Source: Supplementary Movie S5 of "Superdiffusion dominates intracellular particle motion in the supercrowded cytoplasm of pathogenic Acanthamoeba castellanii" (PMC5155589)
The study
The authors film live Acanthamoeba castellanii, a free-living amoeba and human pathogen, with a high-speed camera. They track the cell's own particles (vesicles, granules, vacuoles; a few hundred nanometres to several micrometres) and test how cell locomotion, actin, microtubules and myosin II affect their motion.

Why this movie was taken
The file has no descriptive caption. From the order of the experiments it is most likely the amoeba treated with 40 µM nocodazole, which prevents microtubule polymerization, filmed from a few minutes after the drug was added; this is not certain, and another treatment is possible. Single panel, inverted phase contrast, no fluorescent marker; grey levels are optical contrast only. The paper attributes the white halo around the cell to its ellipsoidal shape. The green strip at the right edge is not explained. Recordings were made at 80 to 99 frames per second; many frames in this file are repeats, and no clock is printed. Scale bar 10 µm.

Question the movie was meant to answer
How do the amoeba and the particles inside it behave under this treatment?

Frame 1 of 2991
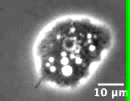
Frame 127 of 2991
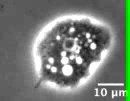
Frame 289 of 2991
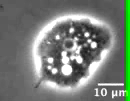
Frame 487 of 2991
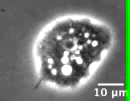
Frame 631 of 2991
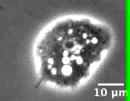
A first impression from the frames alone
The margin is frozen while the interior keeps moving persistently. Seen: the outline, the lobe, the scalloped side and the thin process keep nearly the same shape in all panels, while vacuoles move micrometres. The summary's tracking gives displacement exponents mostly near 1.5. Known: crawling Acanthamoeba constantly reshapes its margin, and cytoplasmic motion is often tied to protrusion. Inference: internal force generation or slow network deformation seems uncoupled from the edge. That would suit separate internal and cortical actomyosin pools, or an edge pinned by adhesion. It cannot be assigned to the drug.

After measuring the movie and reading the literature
Amoeba outline stands still while contents move
In this roughly half-minute film of one amoeba the outline stays nearly fixed while vacuoles inside wander several micrometres, an effect (locomotion stopped, contents still moving) that the source paper already reports for amoebae treated with an actin drug.

What cannot be tested comes first. There is one cell, no before-drug record and no actin or myosin label, so neither the drug as cause nor separate force generators can be shown. The one test of coupling that could be run came out mixed.

What is seen: in this cell the outline hardly moves while vacuoles wander. The file is compressed and the halo partly saturated, so I used keyframes only and unsaturated grey levels. Outline displacement is 0.05-0.06 um and does not grow with lag; an artificial 0.19 um shift is recovered. At the inner edge 89 of 111 angles are steady to 0.12 um; of the other 22, granules probably explain 7 and the rest may include small real shifts. All 12 full-length vacuole tracks range over 1.4-6.9 um, and 11 of 12 have raw short-lag exponents of 1.31-1.72, close to the first reader's 1.5. Longer lags and shorter tracks give lower values.

The outline is not wholly indifferent to the interior. Vacuole and neighbouring inner edge move together radially in 4 of 11 cases and oppositely in 1; the outer edge shows this in 1 of 12. Optical spill or slight image jitter could contribute. The safe statement is that vacuoles move micrometres without edge motion of similar size, not that edge and interior are uncoupled.

Of four other movies, two crawl, one is nearly still throughout, and one creeps slowly while its contents move.

The presumed nocodazole label is probably wrong. The cell in Fig. 8A is in S4; S1 and S2 match the untreated and blebbistatin figures. S5 is most likely latrunculin A, by elimination and by the paper's description. Against this, Fig. 7A is a different cell with shorter excursions, and no caption names the drug.

Under either drug the finding is ordinary. The paper states that latrunculin stops locomotion but not intracellular motion, plots superdiffusion and persistent velocity correlation, and repeats the contrast in the Discussion. Because protrusion needs actin polymerization (established knowledge), a static edge is expected. Myosin II as the residual driver is inferred from the paper's blebbistatin data and has a parallel in fibroblast vesicles (PMC6125338). Only the edge measurement in one cell is new.

A decisive test would film one labelled cell before and after latrunculin, then add blebbistatin, with less compressed video.

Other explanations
1. Codec or saturation freezing of the edge: below 3%. For: saturated halo. Against: keyframes only; injected 0.19 um recovered; S1 and S3 outlines move.
2. S5 is a second nocodazole cell or another treatment: about 15%. For: nocodazole also slows locomotion, the S4 nocodazole cell is nearly fixed, and S5 vacuoles range widely. Against: Fig. 8A is S4; nocodazole cells are described as rough.
3. Short pause in an untreated or poorly spread cell: about 5-10%. Not excluded; no before-drug record.
4. Weak edge-interior coupling below about 0.1 um: open. For: 10 of 11 signed inner-edge correlations positive, 4 positive at p about 0.01. Against: 1 of 11 significantly negative; outer edge gives 1 of 12; pooled speed test rho 0.27, p=0.17. Small whole-image jitter or optical spill from vacuoles could also give positive values; not separated.
5. Separate internal and cortical actomyosin pools: untested. A passive or adhesion-pinned edge looks the same; pixel change falls gradually toward the margin (43.7 to 11.1 grey levels), partly because vacuoles are absent there.
6. Stage drift imitating interior motion: excluded by the fixed outline.

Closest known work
PMC5155589 (opened; source, and nearest): same organism and same effect, in words and MSDs. Left as new: only the edge measurement in one cell.
PMC6125338 (opened, passages): fibroblast vesicles; cytochalasin D or colchicine change diffusivity about twofold at most, blebbistatin lowers it about 10-40 fold. Same dependence of interior motion on myosin II; other cell type; no margin measurement in the passages read.
PMC4801864 (opened, passages): Dictyostelium mitochondria under latrunculin B and nocodazole; movement mainly microtubule-dependent. Other organelle and species; no margin measurement in the passages read.
PMC8508806 (not opened, abstract only): myosin II work and organelle order in T cells.

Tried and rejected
Dark-level segmentation of S1-S4 failed (fragments), replaced by a not-background outline. First radial-edge script crashed, fixed in a check. All-blob exponents (S5 median 0.71) mixed in static halo features and are not used. My noise subtraction is also rejected: applied to the 12 full tracks it gives impossible exponents above 3, so the noise floor was overestimated and the earlier noise-subtracted median of 1.27 is unreliable; raw values are reported. My earlier reading that most inner-edge excursions are granules is narrowed to 7 of 22 angles: the brightness correlation (rho -0.47 or lower in 17 of 22) is partly circular, and it is positive at 2 angles. The earlier pooled speed test (p=0.17) missed the signed local correlations. About 46 local correlations were run without multiple-test correction. The seven searches found no paper measuring edge against interior motion in Acanthamoeba.

